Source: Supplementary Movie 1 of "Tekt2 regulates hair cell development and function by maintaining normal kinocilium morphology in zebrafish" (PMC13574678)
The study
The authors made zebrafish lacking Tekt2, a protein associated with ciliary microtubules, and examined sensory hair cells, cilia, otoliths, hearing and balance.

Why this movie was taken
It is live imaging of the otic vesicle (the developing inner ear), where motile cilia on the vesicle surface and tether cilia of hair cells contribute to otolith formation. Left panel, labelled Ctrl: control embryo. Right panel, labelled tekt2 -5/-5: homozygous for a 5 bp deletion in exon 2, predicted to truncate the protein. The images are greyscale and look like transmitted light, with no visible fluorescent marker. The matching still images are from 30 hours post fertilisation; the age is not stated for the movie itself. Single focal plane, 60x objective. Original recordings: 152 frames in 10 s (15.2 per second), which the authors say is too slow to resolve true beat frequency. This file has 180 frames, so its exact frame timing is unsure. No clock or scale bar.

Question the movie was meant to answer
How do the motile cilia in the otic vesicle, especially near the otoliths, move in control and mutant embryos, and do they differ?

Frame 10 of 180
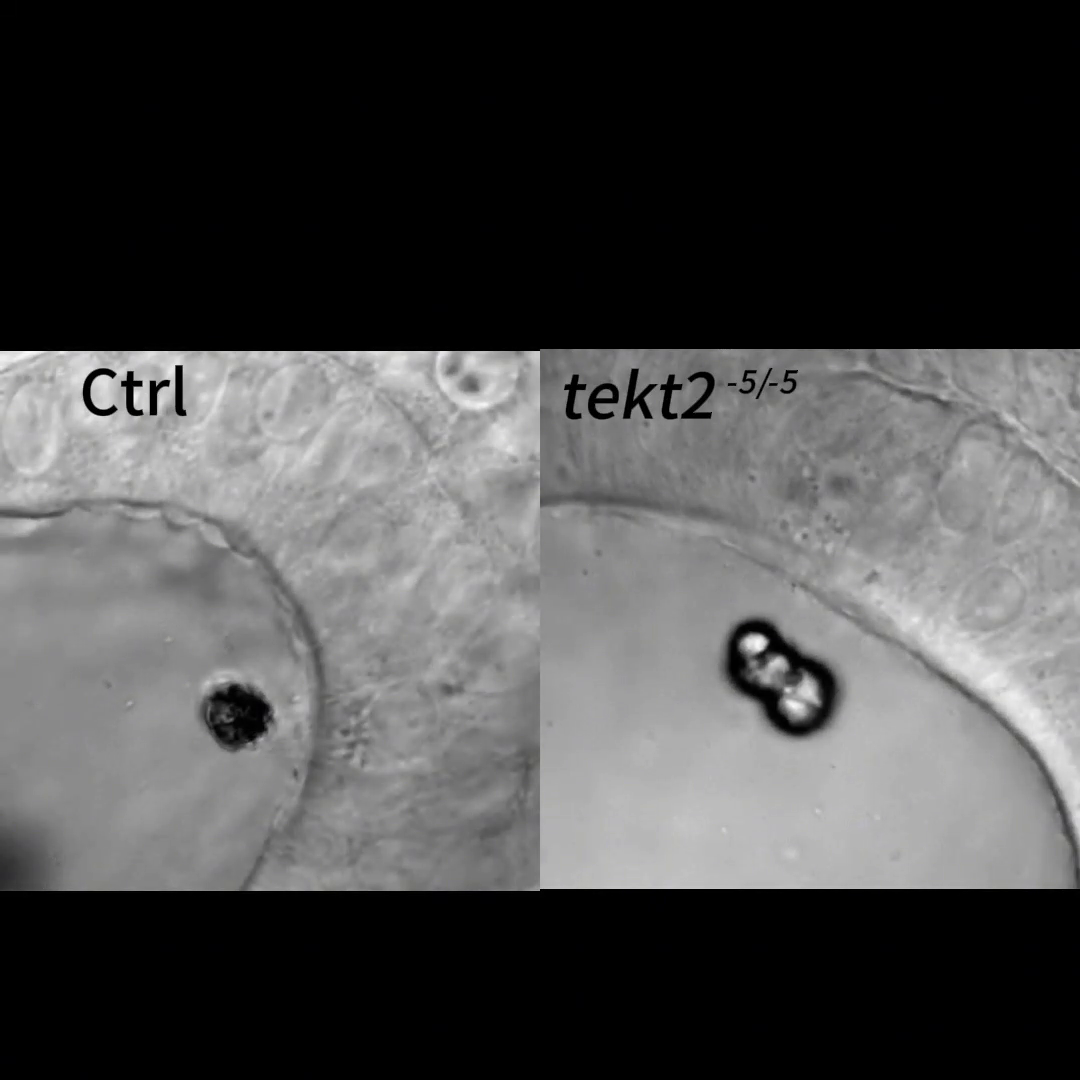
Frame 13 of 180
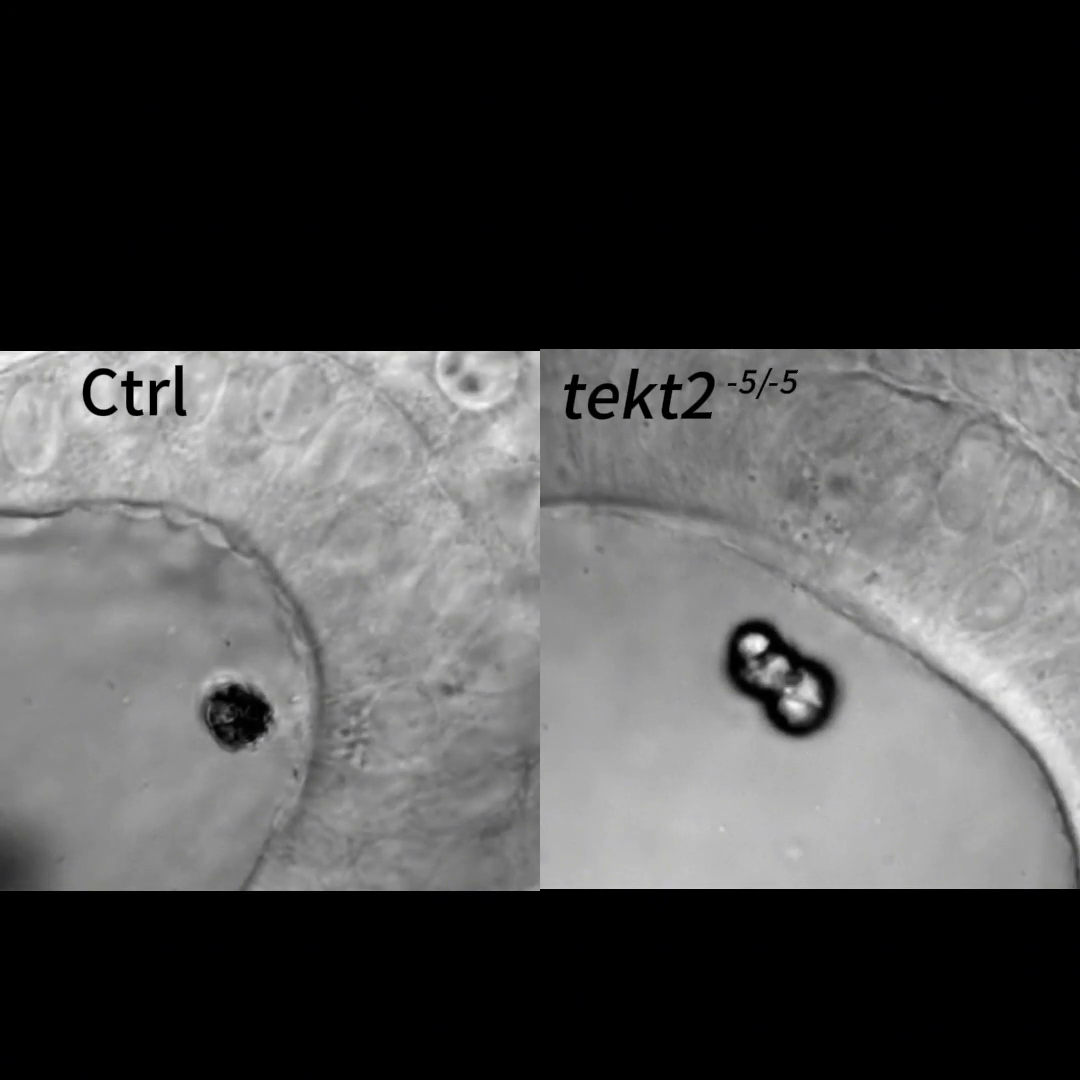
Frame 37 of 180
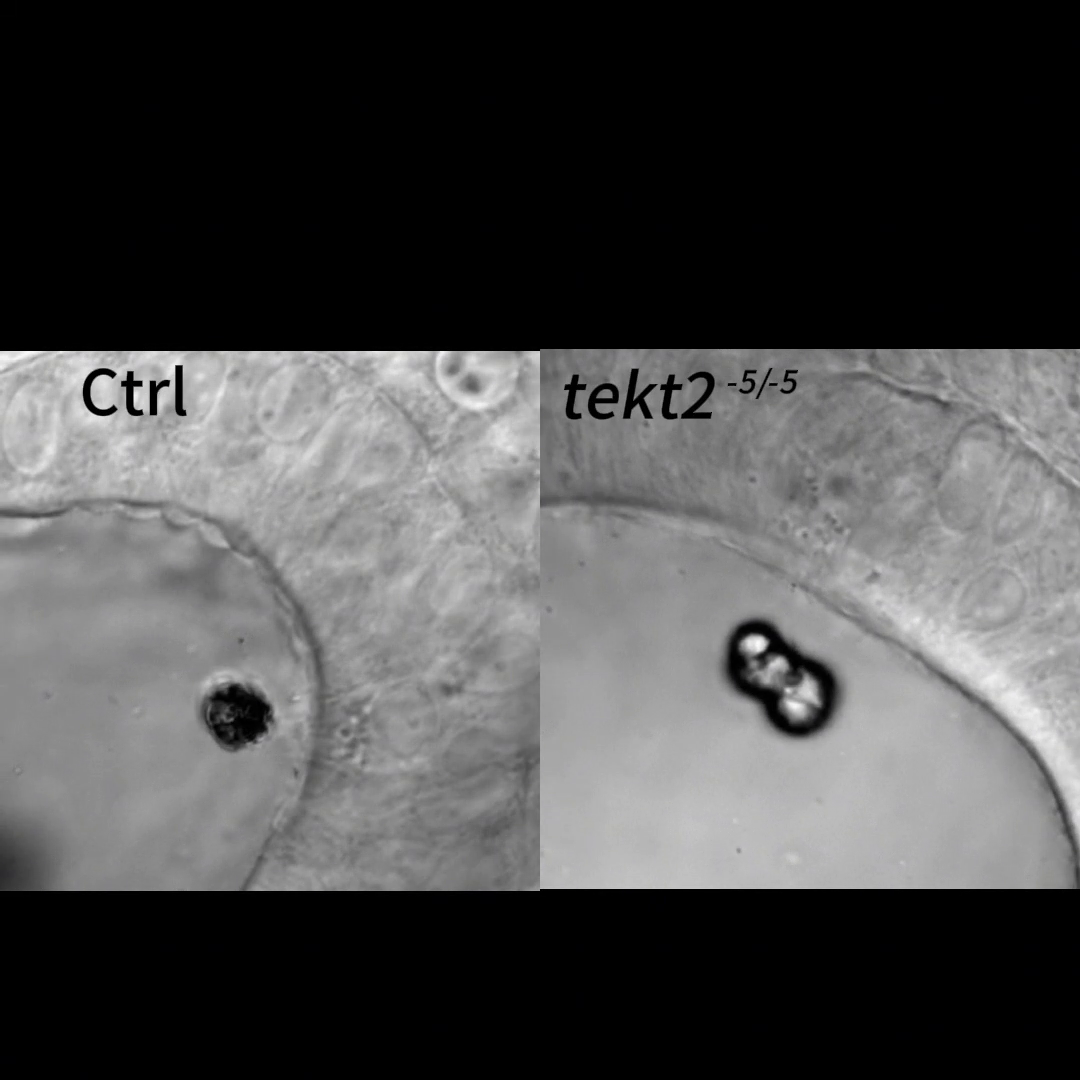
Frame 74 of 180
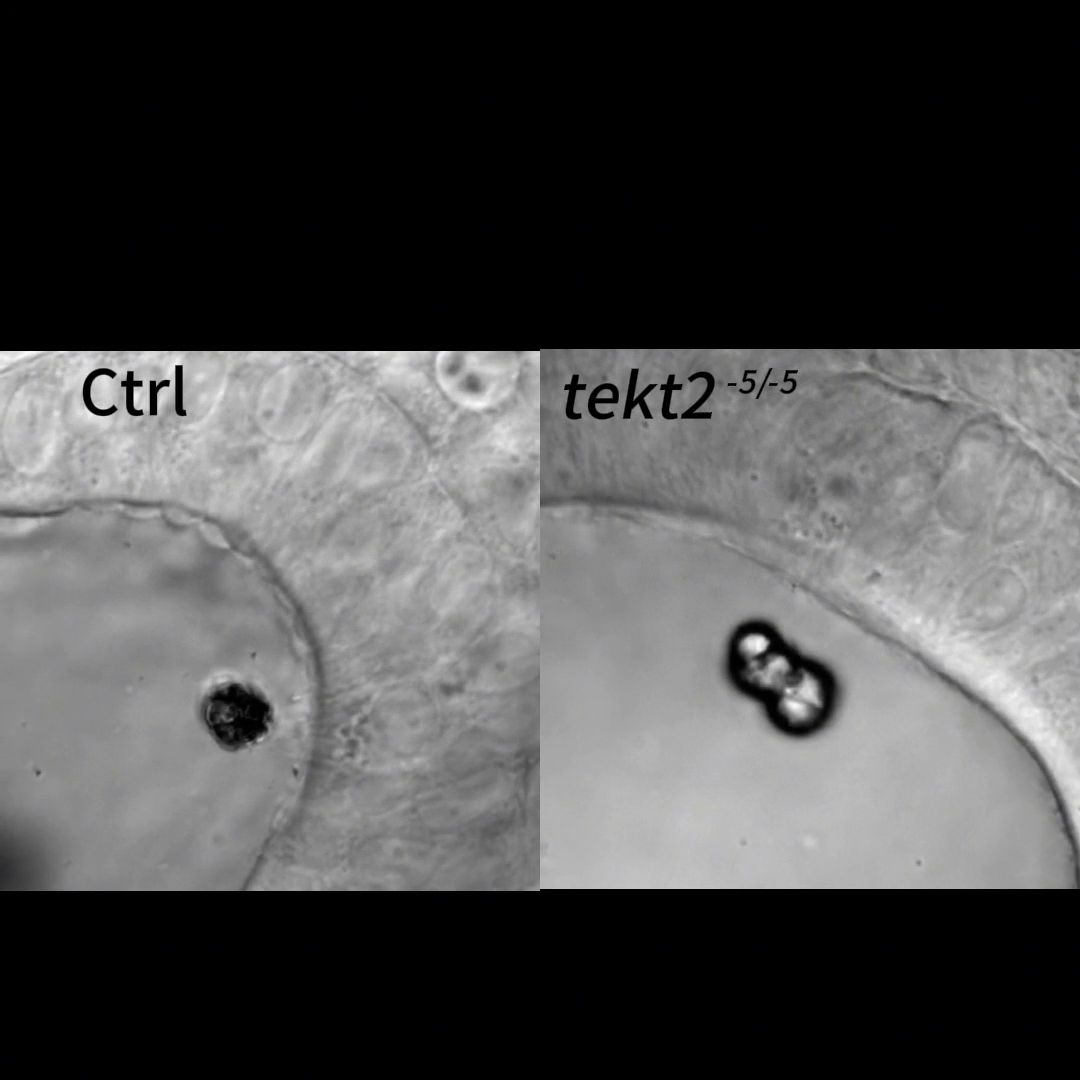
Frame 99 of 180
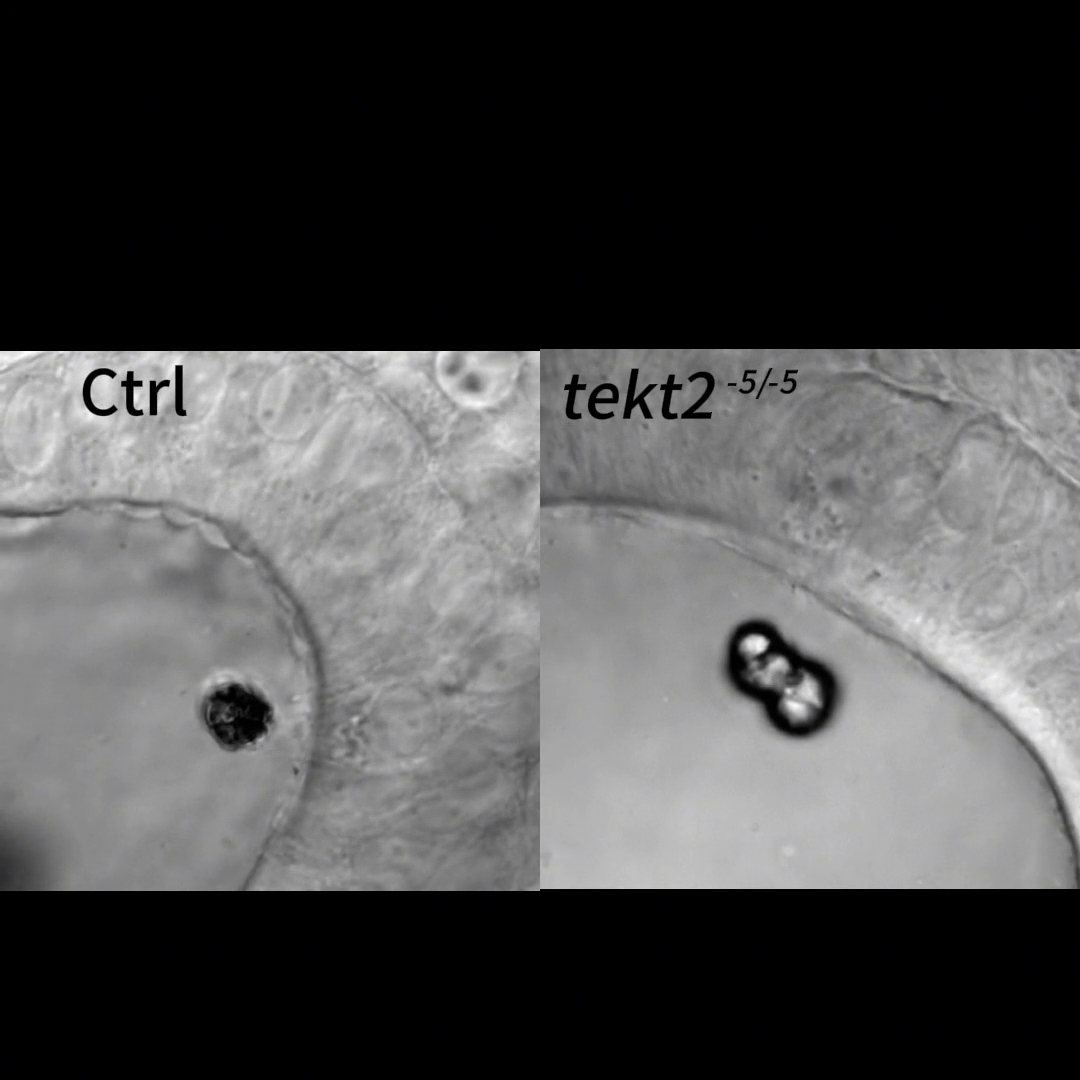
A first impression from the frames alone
A recurring line beside the control otolith is probably a beating cilium, but its rhythm may be partly set by compression. Seen: a thin dark line returns to one site about every six frames and often lies nearer the otolith in the next image. A motile cilium is still the likeliest source. Two points were not weighed in the notes. First, the kymograph through the mutant otolith shows compression steps about every 12 frames, read by eye near frames 9, 21, 34, 46, 96, 109, 120, 133 and 145. Many line appearances fall at or beside those steps, and the others fall roughly midway. The encoder may therefore show a fast-moving cilium clearly only in its better-coded frames, so the roughly 3 per second rhythm may not even be a true alias. Second, if the rhythm is real, a slow beat of about 3 per second is not excluded, because a cilium could leave the focal plane for most of each stroke. Either reading changes what can be said about beating.

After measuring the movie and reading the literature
A cilium's aliased rhythm, not a compression artefact
In one control ear a thin line returned 25 times beside the ear stone, about 3.2 times per second, close to the apparent rate of about 200 per minute that the paper reports and warns may be aliased, and it showed no lock to the suspected 'compression steps', which are real 1.55 per second movements of the mutant embryo.

What could not be done comes first: there was no uncompressed recording, frame-type record or high-speed film, so the test that would settle the compression question is missing. All counts are from one control and one mutant ear.

Motile cilia near the poles of the fish's early ear stir the fluid around the growing otoliths. The first reader saw a line returning beside the control otolith and asked whether its rhythm came from compression, since the mutant half showed steps about every 12 frames.

The line is real. It returned 25 times between frames 9 and 154 to one small patch, with a spectral peak that 0 of 300 shuffles matched and a nearby fluid site lacked. Of 25 steps between consecutive visible frames, 19 went toward the otolith and 1 away. That it is a cilium is inferred.

The compression argument fails on its main evidence. All 15 steps belong to the mutant half and are displacements with a sharp rise and slow relaxation, at 1.55 Hz; heartbeat is my inference. The line showed no significant lock to them, to the cadence or to sharpness. Against this, it is less often strong in one of five cadence phases, and 26 peaks could miss a weak link. A particle is carried through consecutive frames at the site.

The authors exported at 24 frames per second; 32 of 34 every-fifth frames are near-repeats. Removing them gives 3.28 Hz, 197 per minute; simple counting gives 3.15 Hz, 189 per minute, and the phase slips late. The paper reports about 200 per minute for both genotypes and says that 15.2 frames per second may alias a faster beat. So rate and main caution are in print.

The reader's second point stands: a slow beat is not excluded. A visible stroke and unseen return fit the one-way motion; so does sampling of a fast beat. Phase drift fits both. I favour a fast beat because of work cited by the authors, which I could not open.

One weak lead: the control otolith's edge also carries 3.28 Hz, in fairly stable phase with the line. But the whole stone moves most at 1.67 Hz, so a control heartbeat and its harmonic could explain it. I give cilium-driven rocking 0.2.

The paper's figures were not available. What remains new is a technical check, of low interest.

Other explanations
1) Encoder sets the rhythm: about 0.05. For: the line is less often strong in one of five cadence phases (19% against 29-38%), and fluid sharpness is borderline (p 0.08). Against: the supposed steps are motion of one panel, and no lock was found. Smearing of single frames is real but does not explain the period. The deciding test, the uncompressed file, could not be run.
2) True slow beat near 3.2 Hz that leaves the plane on return: about 0.2, not excluded. For: 19 of 25 steps one way, 1 back. Against: faster beats cited by the authors. Phase drift does not decide: SD 0.157 cycle per second fits a 3.28 Hz oscillator of quality 10-20 or a 33.7 Hz one of quality about 150.
3) Second harmonic of a control heartbeat: about 0.04 for the line. For: 3.28 is twice 1.64 Hz; the control right wall has 5.8x median power at 1.64 Hz (and 5.3x at 1.55), and the control otolith's vertical motion peaks at 1.67 Hz. Against: wall and tissue motion at 3.28 Hz is below 0.01 px and not above median in most traces (ratios 0.5-1.5), while the line sweeps some 20 px.
4) Drifting particle: about 0.02; the one seen crosses once.
5) The 12-frame steps as something other than heartbeat (twitching, stage): heartbeat about 0.85, from rate and regularity of 15 steps; no heart is in view, so the cause is untested.

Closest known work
Nearest: PMC13574678 (opened): the source; same kind of site, same apparent rate (about 200 against my 189-197 per min), same aliasing caution. Left as new: only the check that the rhythm is not locked to the supposed compression steps, and that those steps are mutant-panel motion.
PMC3555896 (opened, abstract): high-speed video of the otic vesicle; motile cilia lie at the poles near forming otoliths, 92-98% of cilia immotile. Same place; no rate given.
PMC4360185 (opened, passages): at 25 hpf motile cilia on cells neighbouring immotile kinocilia; no rate found.
PMC5043386 (opened, passages): 20 fps insufficient for rigorous quantification of cilia beating about 12 per second; same caution, other organ.
PMC9270974 (opened, passages): central-canal cilia 17.1 +/- 5.8 Hz; other organ.
PMC10715920 (opened, passages): review; early otic cilia beat in a circle, which would allow a stroke leaving the plane.
PMC7616081 (opened, passages): flagellar beat intervals are noisy.
PMC3328178 (Stooke-Vaughan 2012) and PMC3821763 (Colantonio 2009): tried, not in the open collection; published otic beat rates not verified.

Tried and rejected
First crop missed the otolith. Phase-concentration simulation was badly matched: no model reached the observed value; discarded. Its replacement does not separate slow from fast. Per-pixel search for the rhythm in the mutant gave particles and otolith edges; one focal plane, so this does not show immotility. Whole-otolith tracking was noisy and peaked elsewhere. No movie file for frame types. Fig. 3 request refused. On re-reading I withdrew the statement that control tissue has at most weak power at 1.64 Hz: one wall has 5.8x median.

